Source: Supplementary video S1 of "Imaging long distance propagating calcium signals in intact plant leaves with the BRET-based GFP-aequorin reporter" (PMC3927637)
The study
The authors express G5A, a fusion of GFP and the light-emitting calcium-sensitive protein aequorin, in Arabidopsis thaliana, compare it with aequorin alone, and test whether an ordinary cooled CCD camera can image calcium in leaves.

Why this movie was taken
It tests G5A in an intact plant given a salt stress at the roots. A 4-week-old G5A plant (Col-0, reporter driven by the 35S promoter) was loaded with the cofactor coelenterazine, placed with its roots in water in a tube separated from the leaves by the cap, and kept in the dark for 20 min before the movie starts. Panel A is a still bright-field view of the rosette from above (scale bar 2 cm). Panel B shows light emitted by G5A in grey levels, brighter when free calcium is higher; no excitation light is used. Each frame collects 30 s of light; the clock is in min:s, from 00:00 to 82:00. NaCl (200 mM final) is given to the roots at 5 min. Background camera noise is visible.

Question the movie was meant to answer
Does light emission from the leaves change after salt is given to the roots, and if so when, where and for how long?

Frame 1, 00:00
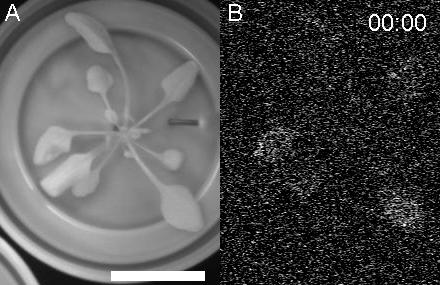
The system is an intact Arabidopsis rosette whose leaf blades join a short central stem through petioles, with vascular strands connecting them to roots hidden in water below the cap. Cells carry G5A, in which aequorin bound to coelenterazine oxidises its cofactor when calcium binds. The energy passes largely to the fused GFP, so emission reports free calcium, presumably mainly cytosolic. Each reaction consumes a charged reporter, so brightness also depends on expression, cofactor loading and the remaining pool.

Plant cells normally keep cytosolic calcium near 100 nM by pumping it into the vacuole, ER and cell wall space. In other work, salt opens calcium entry in root cells within seconds, and a signal can spread to the shoot. Here only the roots will receive NaCl, so any leaf response must reflect something transmitted: a calcium or electrical signal, a hydraulic change, or sodium carried in the xylem.

Five minutes before salt, the leaves are near rest. A weak glow rises above camera noise over the large blade opposite the long-stalked leaf and over one older side blade, with fainter traces in two others; petioles and centre are not distinguishable. This is probably basal discharge, perhaps with some residual response to handling or darkness, and the differences between leaves may reflect uneven loading.

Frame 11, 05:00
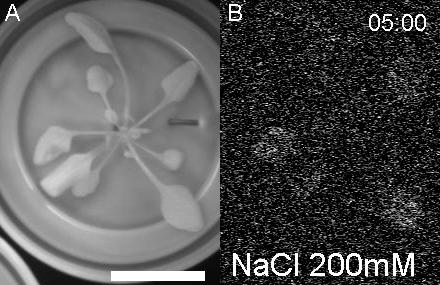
The leaves stay at their resting level through the five minutes before salt. The same two blades keep the strongest weak glow and the same two others their fainter traces, with no flash, travelling front or newly lit leaf. Because this pattern persists, it probably reflects stable leaf-to-leaf differences in charged G5A or resting calcium rather than a passing signal. Any slight dimming is no larger than the frame-to-frame flicker, so fading handling effects or cofactor loss cannot be read from it. Steady, low emission also suggests that little of the reporter pool is being spent, leaving it available to report a later rise.

NaCl reaches the roots now, and the leaves show no response yet. Root cells are probably starting to take up sodium and lose water as calcium channels open, but they are out of view. One 30 s exposure at the time of addition cannot exclude a faint or very brief leaf signal; the delay to any clear rise will help separate fast transmission from slower transport in the xylem.

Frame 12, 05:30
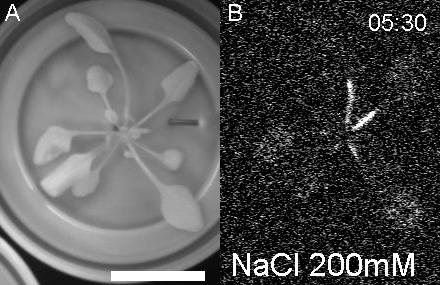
The salt signal has reached the shoot: within about 30 s of root treatment, free calcium rises in the petioles, well before any blade responds. G5A lights the inner stretches of the petioles of the long-stalked leaf and the neighbouring leaf on the same side, more weakly that of the large opposite blade, with perhaps a trace in one older petiole. The other petioles stay near background and the blades keep their resting glow.

Emission starts near the stem and stops short of the blades, which suggests a wave moving outward; in the long-stalked leaf it is strongest at the outer end. It extends roughly 1 cm from the centre, so the signal covers at least a few tenths of a millimetre per second, although each streak sums 30 s of movement. Salt-triggered calcium waves travel at similar speeds in roots in other work. A relayed calcium, electrical or hydraulic signal therefore seems likelier than sodium arriving in the xylem. The selectivity may reflect vascular connections, or uneven loading.

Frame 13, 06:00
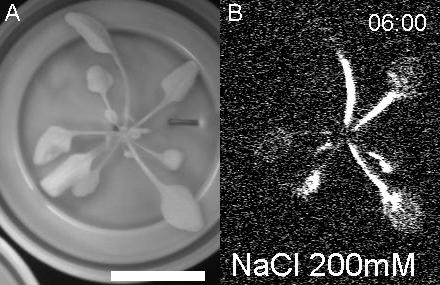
The calcium wave is now moving from petioles into leaf blades, which supports an outward-travelling signal. G5A emission has strengthened along the three petioles that responded first and advanced by roughly 0.6 to 1 cm, about 0.2 to 0.4 mm/s. It reaches the base of the large opposite blade, where the signal broadens, while that blade's outer part stays much dimmer. The long-stalked leaf's neighbour begins to respond at its blade base and along one margin. The inner petioles remain bright, so calcium probably stays raised behind the front, although summed exposures blur its duration.

The small round leaf and an older leaf have now joined, so part of the earlier selectivity was delay. The left-hand leaf is starting too: a short inner stretch of its petiole is weakly lit while its blade keeps almost its resting glow. The small upper leaf shows at most a faint haze. The pattern suggests vascular routing, with channels probably relaying calcium entry from cell to cell, but emission cannot separate this from a hydraulic or electrical trigger.

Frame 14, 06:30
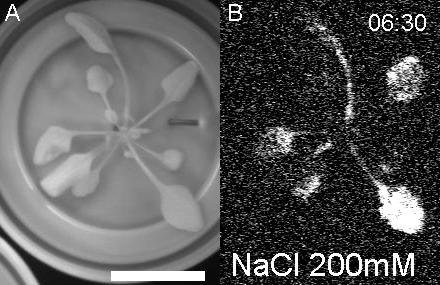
The calcium signal is passing out of the petioles and spreading through the blades as a transient pulse. G5A emission has collapsed in the neighbour's petiole and faded strongly in those of the long-stalked leaf and the large opposite leaf. This corrects my suggestion that calcium stays raised behind the front: petiole cells seem to recover within about a minute, probably as pumps and exchangers clear calcium, although local use of charged G5A could add to the fall.

The large blade now glows intensely almost throughout, so the signal crossed roughly 1 cm in 30 s, about 0.3 mm/s, much as in the petioles. The neighbour's whole blade responds more weakly, and emission enters the long-stalked blade along one side. The left-hand blade joins late, from its petiole end. The small upper leaf now has a faint diffuse glow just above its resting level, so it probably responds too, but very weakly. The small round leaf has nearly faded and the older leaf is dimming. Branching veins probably distribute the signal to mesophyll, where many responding cells add to the light.

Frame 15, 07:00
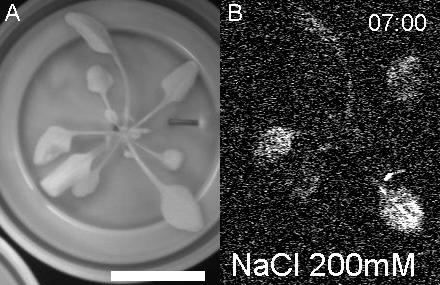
Most of the shoot is now recovering, while the last blade to join is still filling in, so calcium behaves as a pulse that each leaf runs on its own schedule. G5A emission has almost gone from the long-stalked leaf's petiole and most of the large leaf's petiole. The neighbour's blade and the older leaf have also dimmed, and the small upper leaf's faint glow is back at its resting level after a single exposure or two. The large blade, almost uniformly intense 30 s ago, has faded most toward its base and stays brightest in its outer part, as expected if cells recover in the order they were reached. The left-hand blade has evened out beyond its petiole end as its petiole fades, and the long-stalked blade keeps only a weak glow.

Pumps and exchangers are probably returning calcium to stores and the cell wall space; spent G5A could exaggerate the decline. The sharp curved streak beside the small round leaf lies off the leaf outline and is probably a particle hit on the camera, not a calcium response.

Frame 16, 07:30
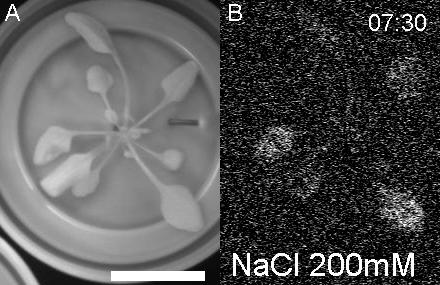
The shoot is now in recovery throughout: no leaf newly responds, and calcium falls even in the left-hand blade, the last to join. G5A emission in the large blade has dropped clearly, still strongest toward its outer end where the wave arrived last. The long-stalked leaf is close to noise, but its inner petiole keeps a faint trace above its resting level, while its neighbour and the older leaf keep only faint glows. The small upper leaf stays at rest.

The roots presumably remain in NaCl, yet no second wave has followed so far, which suggests that leaf cells are responding to a passing signal, although two and a half minutes is a short test. Channels have probably closed while pumps and exchangers clear calcium. The two brightest blades also had the highest resting glow, so part of what remains is baseline; dimming through spent G5A remains possible. The streak beside the small round leaf has vanished, consistent with a particle hit.

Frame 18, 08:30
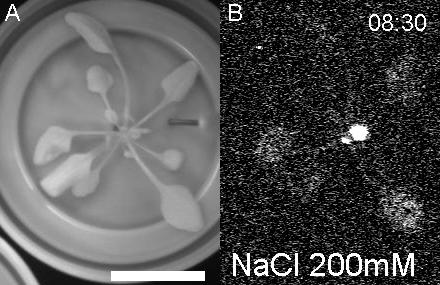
The mature leaves continue to recover, while the rosette centre may be starting a second, separate calcium response. G5A emission falls further in the left-hand and large opposite blades, and the neighbour and older leaf are barely above noise, with no new front in any petiole.

By contrast, an intense, compact signal appears within 30 s over the cluster of young leaves beside the stem, with a smaller one close to the stem. It matches the cluster in place and size, about 3 to 4 mm, and a faint patch there 30 s earlier may be its beginning. If real, calcium has surged in young tissue three minutes after the older leaves responded, perhaps because a slower signal arrived or charged reporter there was unspent; cell damage could also discharge G5A. A particle hit remains possible: the signal is abrupt and saturated, and a bright speck lies away from the plant. Persistence would favour biology.

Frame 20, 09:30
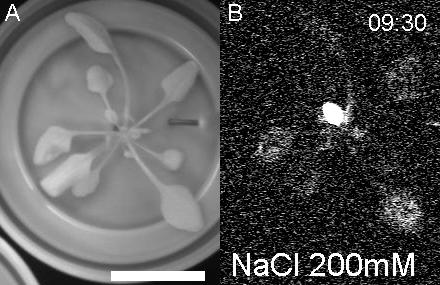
The youngest leaves are now firing calcium pulses one after another, so the central signal is a real response. The young cluster beside the stem stayed intense for a second exposure, at 09:00, in the same place, which rules out my particle-hit alternative. It then fell to a faint trace by 09:30, as G5A in a tiny leaf about 6 mm away, across the stem, rose from a faint patch to an intense glow matching that leaf's position and tilt.

Each young leaf thus seems to run its own brief pulse of roughly a minute. Whether calcium passes between them or a slower signal reaches each through its own vascular strand is unclear. Small, cytoplasm-rich cells may hold more charged G5A, explaining the strength; calcium clearance or reporter exhaustion could end it.

The inner petiole of the long-stalked leaf relights at 09:00 and is still gaining at 09:30, away from the tiny leaf's glare, so a second, weaker signal is starting there. The large opposite and left-hand blades have stopped falling, and both are slightly brighter at 09:30.

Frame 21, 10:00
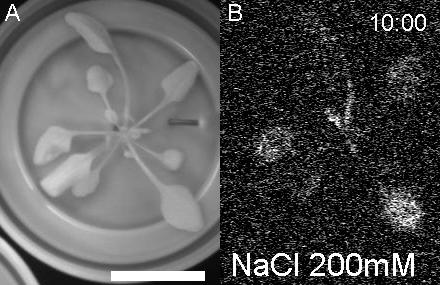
The tiny leaf's calcium pulse has ended within 30 s, while a weak second response is building in mature petioles and blades. G5A emission over that leaf collapses from saturation to a narrow streak at its inner edge, probably its petiole or that of the small upper leaf behind it. The trace over the young cluster has almost gone, which fits brief pulses run separately by each young leaf. Calcium clearance and exhaustion of charged G5A would both give such a fall.

The long-stalked leaf's inner petiole now glows along nearly 1 cm, continuing its rise. A short, faint streak lies on the large opposite leaf's inner petiole, and its blade has brightened by about a fifth in 30 s. This tentatively suggests a second, weaker wave spreading from the stem, perhaps triggered by continuing salt stress at the roots or by the young leaves. Its dimness could reflect less calcium or fewer unspent reporters.

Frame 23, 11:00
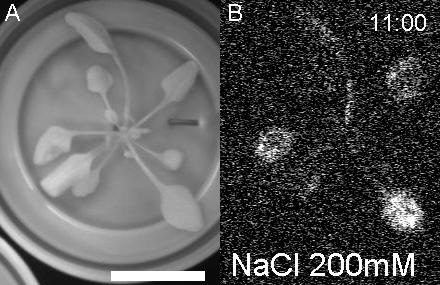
A second calcium rise is now established in the mature shoot, spreading more gently than the first. G5A emission climbs over the minute in the large opposite blade, the left-hand blade and the neighbour's blade, where one edge is brightest. The long-stalked blade becomes faintly visible, with a trace along its outer petiole at 10:30. The large leaf's weak inner-petiole streak fades by 11:00 while its blade brightens, but the middle of that petiole never lights, so outward passage is not shown there. The long-stalked leaf's inner petiole stays lit in place, however, so calcium there seems to remain raised rather than pass as a brief pulse.

The large blade's renewed brightness shows it kept charged G5A, so its earlier dimming was mainly calcium recovery. Leaf cells also do more than answer one passing signal: continuing root stress may be driving this phase, through a slower hydraulic signal, xylem-borne solutes or sodium. Near-simultaneous rises in several blades, without a sharp front, fit such delivery but do not prove it. The tiny leaf's streak has gone, completing its pulse.

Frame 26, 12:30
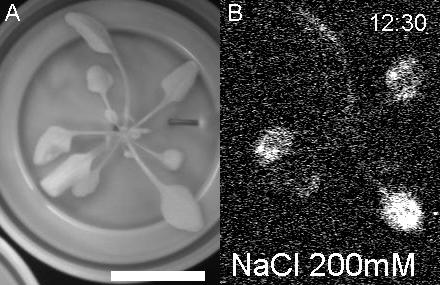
The second calcium rise keeps building in the mature blades while it ebbs in the petiole that first showed it, so the response is shifting outward again, more slowly than before. G5A emission in the large opposite blade climbs until most of the blade is intense, with its petiole junction still lit. The neighbour's and left-hand blades strengthen more modestly, and the older leaf gains a faint patch on one edge.

In the long-stalked leaf, the inner petiole fades to a diffuse trace as the outer petiole and blade brighten. This corrects my 11:00 reading of calcium simply held high there: it looks like a pulse, but one lasting about three minutes rather than under one.

The blades rise together over minutes with no sharp front, so a water-potential change or solutes carried in the xylem probably sustain calcium entry, though a slow relay is possible. Sodium itself is less likely this early: in potato, stem width changes 3 to 5 min after root salt, but leaf sodium builds up only after hours (PMC10816847). The strong renewed light shows that the large blade still had ample charged G5A; the weaker blades may have less reporter or a smaller calcium rise.

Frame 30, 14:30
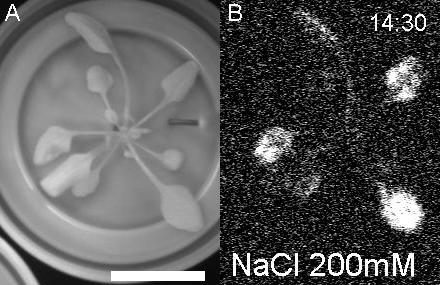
The mature blades are still driving their calcium upward, so the second phase is a sustained, leaf-wide response, unlike the one-minute pulses of the first. G5A emission climbs steadily over these two minutes in the neighbour's and left-hand blades, while about half the large opposite blade becomes saturated, hiding part of any further rise there. The long-stalked blade brightens slightly, and the older leaf's patch gains about a third. The small upper leaf, almost silent in the first wave, now develops a faint but lasting glow.

The rise is uneven within blades: the left-hand blade is strongest toward its outer end, and the neighbour's along its flanks. No front sweeps between these places; they intensify in place. Solutes or tension carried by the xylem could make cells there respond most, although folding and local reporter content could also matter. Calcium entry probably still outpaces pumping.

A thin, weak trace persists along the long-stalked leaf's petiole, so my three-minute pulse there was too neat: calcium seems to have fallen only partly. The continuing rise argues against reporter exhaustion in these blades so far.

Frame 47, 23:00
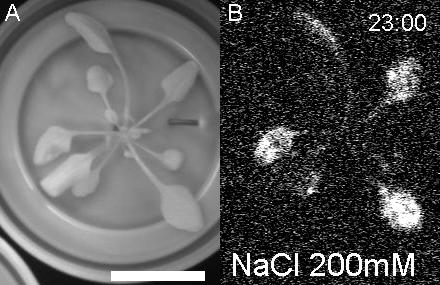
The second calcium rise passes its peak during these eight and a half minutes and begins a slow decline, lasting far longer than the first pulse. G5A emission stays high in the three brightest blades until about 20:00. By 23:00 it has dropped moderately in the neighbour's and left-hand blades, and the large blade is less saturated, fading first toward its base. The older leaf peaks later, near 20:00 to 22:00. The small upper and small round leaves hold weak glows about three times their resting level, so they take part too. Brief local flashes on the small upper leaf (17:00, 18:30) and at the older leaf's tip (22:00) recur too often on these leaves to be chance camera hits, and may be patches of cells firing separately.

Petioles keep their own timing. The long-stalked leaf's petiole rebrightens around 16:00 to 19:00 and then weakens on its inner stretch, while its blade stays lit along one side. The neighbour's petiole lights next to the blade around 19:00, and the trace reaches toward the stem by 21:30, so my outward-only picture of this phase was too simple: calcium may also spread from blade back into petiole, or petiole cells may respond later.

Calcium pumping probably now slightly outpaces entry. Depletion of charged G5A becomes harder to exclude after such prolonged emission.

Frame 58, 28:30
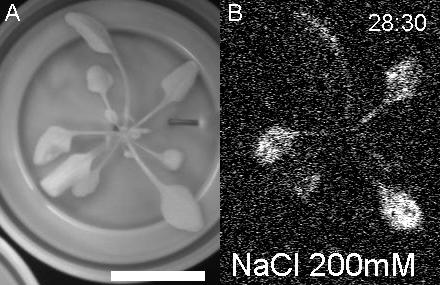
The mature blades continue their slow calcium decline while two petioles become more active, so blade and petiole tissues are now clearly on different schedules. Over five and a half minutes, G5A emission falls gradually in the neighbour's and left-hand blades, and the large blade loses most of its saturation, dimming patchily inside. The older leaf and the long-stalked blade decline alongside, each by about a fifth. The neighbour's petiole brightens by 24:00, most strongly at its inner end, and stays lit to 28:30. The left-hand petiole, at first lit mainly beside its blade, gains a thin trace that reaches toward the stem from about 26:00.

Spent reporter can only dim the light, so the brighter petioles most simply mean that calcium is rising there, probably in cells around the vascular strands exposed to changes in xylem tension or solutes. The left-hand trace fits blade-to-stem spread, but the neighbour's bright inner end argues against that as a general rule. In the blades, calcium recovery and depletion of charged G5A remain inseparable.

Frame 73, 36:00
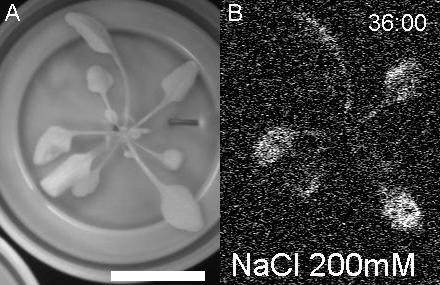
The shoot keeps winding down its long second calcium phase, about half an hour after root treatment, with no new wave and no newly recruited leaf. G5A emission drops gradually in the neighbour's, left-hand and large opposite blades. The large blade stays brightest, its interior dimmer and patchier than its outer rim.

The neighbour's petiole, which had been brightening, now fades along its length, so petiole cells also seem to run a slow rise and fall, later than their blade. The left-hand petiole peaks weakly near 32:00. In the long-stalked leaf the outer petiole, next to the blade, brightens by nearly half by 36:00, while its inner stretch and its blade barely change; calcium is therefore still rising there, since reporter loss cannot add light. Brief flashes on the older leaf (35:00, 36:00) last one exposure but fall on it far more often than on empty background, so at least some are probably local calcium transients rather than particle hits.

The slow blade decline probably reflects calcium pumping and osmotic or ionic adjustment outpacing entry. Exhaustion of charged G5A would look the same, particularly in the large blade's interior, without a final discharge of the remaining reporter.

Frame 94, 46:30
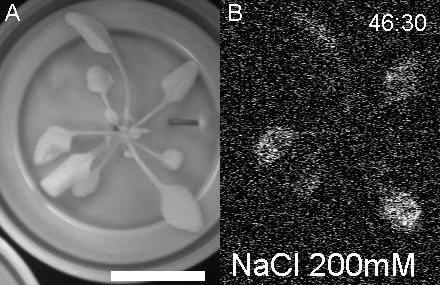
The shoot is still winding down its second calcium phase, and most petioles are now dropping out before the blades, while the long-stalked leaf goes its own way. G5A emission in the neighbour's petiole falls from a clear line to a faint trace by about 40:00 and is almost lost in noise by 46:30. The inner petiole of the long-stalked leaf and the left-hand petiole weaken to about two-thirds and half of their earlier light. The blades decline more gradually: the neighbour's, left-hand and large opposite blades each lose about a fifth to a quarter, the large one staying brightest, and the older leaf's patch fades to a diffuse glow. The long-stalked blade instead brightens by about a fifth, with its outer petiole still lit, so calcium there is probably rising again. No new front appears.

Petiole cells probably clear calcium as salt-driven entry weakens. Petioles are also thin, so a similar fractional fall would take them below detection sooner; their earlier disappearance need not mean faster recovery. Blade light persisting more than 40 min after salt suggests that calcium has not fully settled there, and that some charged G5A remains. How much of the decline is spent reporter is still unresolved.

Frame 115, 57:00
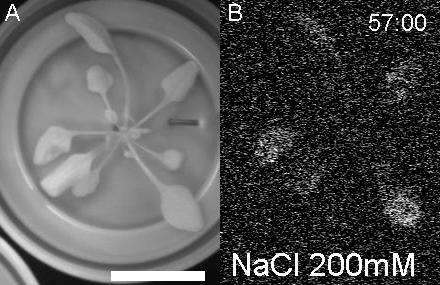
Most mature leaves keep settling slowly, with calcium release or entry still weakening and no new pulse or front more than 50 min after salt. Over ten and a half minutes, G5A emission falls by about a fifth in the large opposite and left-hand blades, while the neighbour's blade thins to a faint, uneven patch. The older leaf dims slightly. The long-stalked blade holds level, and its outer petiole keeps a weak trace after the other petioles have faded into noise.

The large and left-hand blades are again the brightest, as before salt, which probably means that leaf-to-leaf differences in charged G5A or resting calcium are shaping the pattern once more. The long-stalked blade breaks that rule: it now emits several times its light before salt, almost as much as the neighbour's blade and the older leaf, so calcium there probably remains raised. In the other leaves the slow fall fits pumping and salt adjustment as well as reporter depletion.

The compact flash near the stem at 50:00 lasts one exposure, and a similar one lies off the plant at 52:00, so a particle hit is likelier than another young-leaf pulse.

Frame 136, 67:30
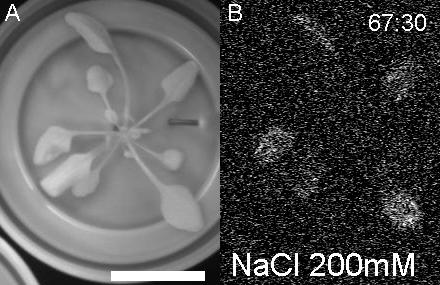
The shoot has nearly levelled off about an hour after salt, with no new calcium pulse, front or newly responding leaf in these ten and a half minutes. G5A emission from the large opposite and left-hand blades is at most slightly lower, and the neighbour's blade and the older leaf vary only within their flicker. The long-stalked blade gains a little more, reaching about the neighbour's brightness, while its outer petiole weakens to a faint trace. The other petioles and young leaves remain indistinguishable from noise.

Calcium entry and removal are probably close to balance in most mature leaf cells, as they adjust to the continuing root stress or return toward rest, while the long-stalked blade's calcium still seems to be edging upward. The persistent glow shows that some charged G5A survives, so the reporter is not fully exhausted. The flattening still does not separate calcium recovery from reporter loss, because a smaller pool at low calcium would also discharge slowly. Without a final discharge of the remaining reporter, similar light need not mean that calcium has returned to its level before salt.

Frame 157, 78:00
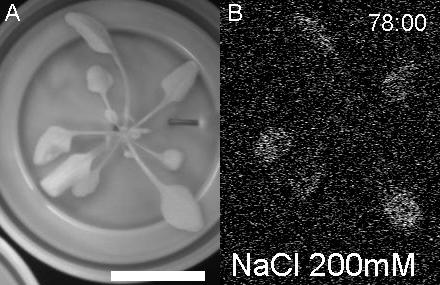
The shoot holds its low plateau more than 70 min after salt, with no new pulse, front or newly responding leaf. G5A emission from the large opposite, left-hand and neighbouring blades drifts down by about a tenth to a sixth, but the empty background darkens by a similar fraction, so this small drift need not be calcium. The older leaf stays faint. The long-stalked blade keeps the level it has reached, despite that darkening, with a faint trace in its outer petiole; other petioles and young leaves are lost in noise.

The leaf cells have probably reached a near-steady balance between calcium entry and pumping, although salt presumably still surrounds the roots. In most blades this suggests that the second phase, like the first, is self-limiting: a rise peaking 10 to 15 min after treatment and subsiding over roughly 45 min, rather than calcium staying high for as long as salt is present. The long-stalked blade is the exception. Adjustment to the ionic and osmotic stress would explain the decline, but a shrinking pool of charged G5A could have lowered the later light, so the plateau does not show that calcium itself is back at rest.

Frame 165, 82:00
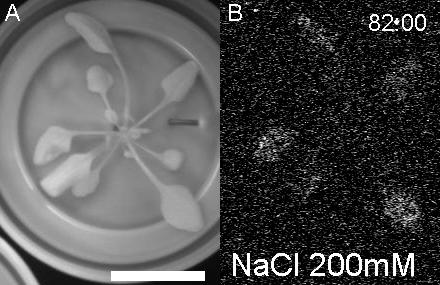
The shoot ends the recording on its low plateau, 77 min after salt, with no further calcium response. G5A emission from the large opposite and left-hand blades changes little beyond the slight darkening of the whole field, the neighbour's blade and older leaf stay faint, and nearly all petioles and the young leaves are lost in noise. The long-stalked blade still emits about four times its light before salt. Calcium entry and removal therefore probably remain near balance in most mature leaves, with a lasting elevation in that one, though reporter loss could hide modest elevations elsewhere.

Over the whole movie, root salt was followed by two leaf phases: a wave appearing in petioles within about 30 s and crossing blades at a few tenths of a millimetre per second, then a slow rise from about 5 min after salt, peaking at 10 to 15 min and fading over most of an hour. Brief young-leaf pulses fell between them. The first probably reflects a rapidly relayed signal, the second slower hydraulic or xylem-borne effects; neither cause is tested here, and no salt-free control is shown.

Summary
In this rosette, G5A emits light when calcium binds, consuming charged reporter. Calcium entry probably raises the signal, and pumps and exchangers lower it. Before salt (00:00–05:00), the blades emitted a weak, stable glow. By 05:30, within about 30 s of root treatment, calcium rose in inner petioles. A wave then moved outward at roughly 0.2–0.4 mm/s, filled the large opposite blade by 06:30 and was fading through most of the shoot by 07:00–07:30. Young leaves near the stem fired brief, intense pulses at 08:30–10:00. A second, slower rise began in a petiole and the largest blades around 09:00–10:00, was established in mature blades by 11:00, peaked at about 15:00–20:00 and declined over most of an hour, with some petioles peaking later (24:00–36:00). By 67:30–82:00 most leaves held a low plateau, but the long-stalked blade climbed slowly from about 37:00 and ended near four times its starting light. A relayed signal probably explains the first phase, and hydraulic or xylem-borne effects the second. Reporter loss could exaggerate the declines.

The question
Yes: leaf emission changes after root salt, and the movie shows when, where and for how long clearly for this plant. Stable frames from 00:00 to 05:00 give the baseline. Frames 05:30–07:30 show a transient wave from petioles to blades, lasting about two minutes overall. Frames 08:30–10:00 show young-leaf pulses. Frames 11:00–57:00 show the prolonged second phase, strongest in the large opposite, left-hand and neighbouring blades. The small upper leaf responded only faintly at 06:30, then glowed weakly from about 13:00 for half an hour or more; the small round leaf joined both phases weakly.

The movie answers only partly whether salt itself is responsible, and when calcium recovers. A second plant in the study (Movie S2) also shows an early signal at 05:30, young-leaf pulses at about 07:30–09:00 and a slower rise after 09:00, but its first light appears as patches in blades rather than in petioles, and some blades stay bright for over two hours. The sequence is therefore repeatable, the route and recovery less so. Neither plant has a water-addition control or a final discharge to correct for spent reporter. Handling matters: in Col-0 seedlings, adding solution without salt gives a small, quick calcium peak (PMC4344247).

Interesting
1. Young leaves pulsed separately, about three minutes after the first wave, and did so in the second plant too. They may receive a slower signal or have a higher threshold. The pulses are fairly certain, as they matched leaf positions, but their cause is not. Test: repeat with a ratiometric calcium sensor, cutting individual vascular connections.

2. The second phase rose within blades without a sharp front and outlasted the first wave many-fold, suggesting a different trigger. In potato, stem width changes 3–5 min after root salt, whereas leaf sodium rises only after hours (PMC10816847), which favours a hydraulic cause over sodium arrival. I am confident of the two time courses, less so of separate mechanisms. Test: compare NaCl, iso-osmotic sorbitol and water, measure xylem sodium, and use mutants such as *tpc1* or *glr3.3 glr3.6*.

3. Some tissues brightened while others dimmed: two petioles (about 19:00–32:00), the long-stalked leaf's outer petiole (to about 36:00) and its blade (about 37:00–67:00). Reporter loss cannot create extra light, so calcium probably rose late in these places. Confidence is high for the brightening, moderate for its cause. Test: use vascular-specific reporters, with final discharge calibration.

4. The older leaf and the small upper leaf gave brief local flashes during the second phase, far more often than empty background. Patches of stressed cells may fire independently; some flashes could still be camera hits. Test: faster imaging at higher magnification.

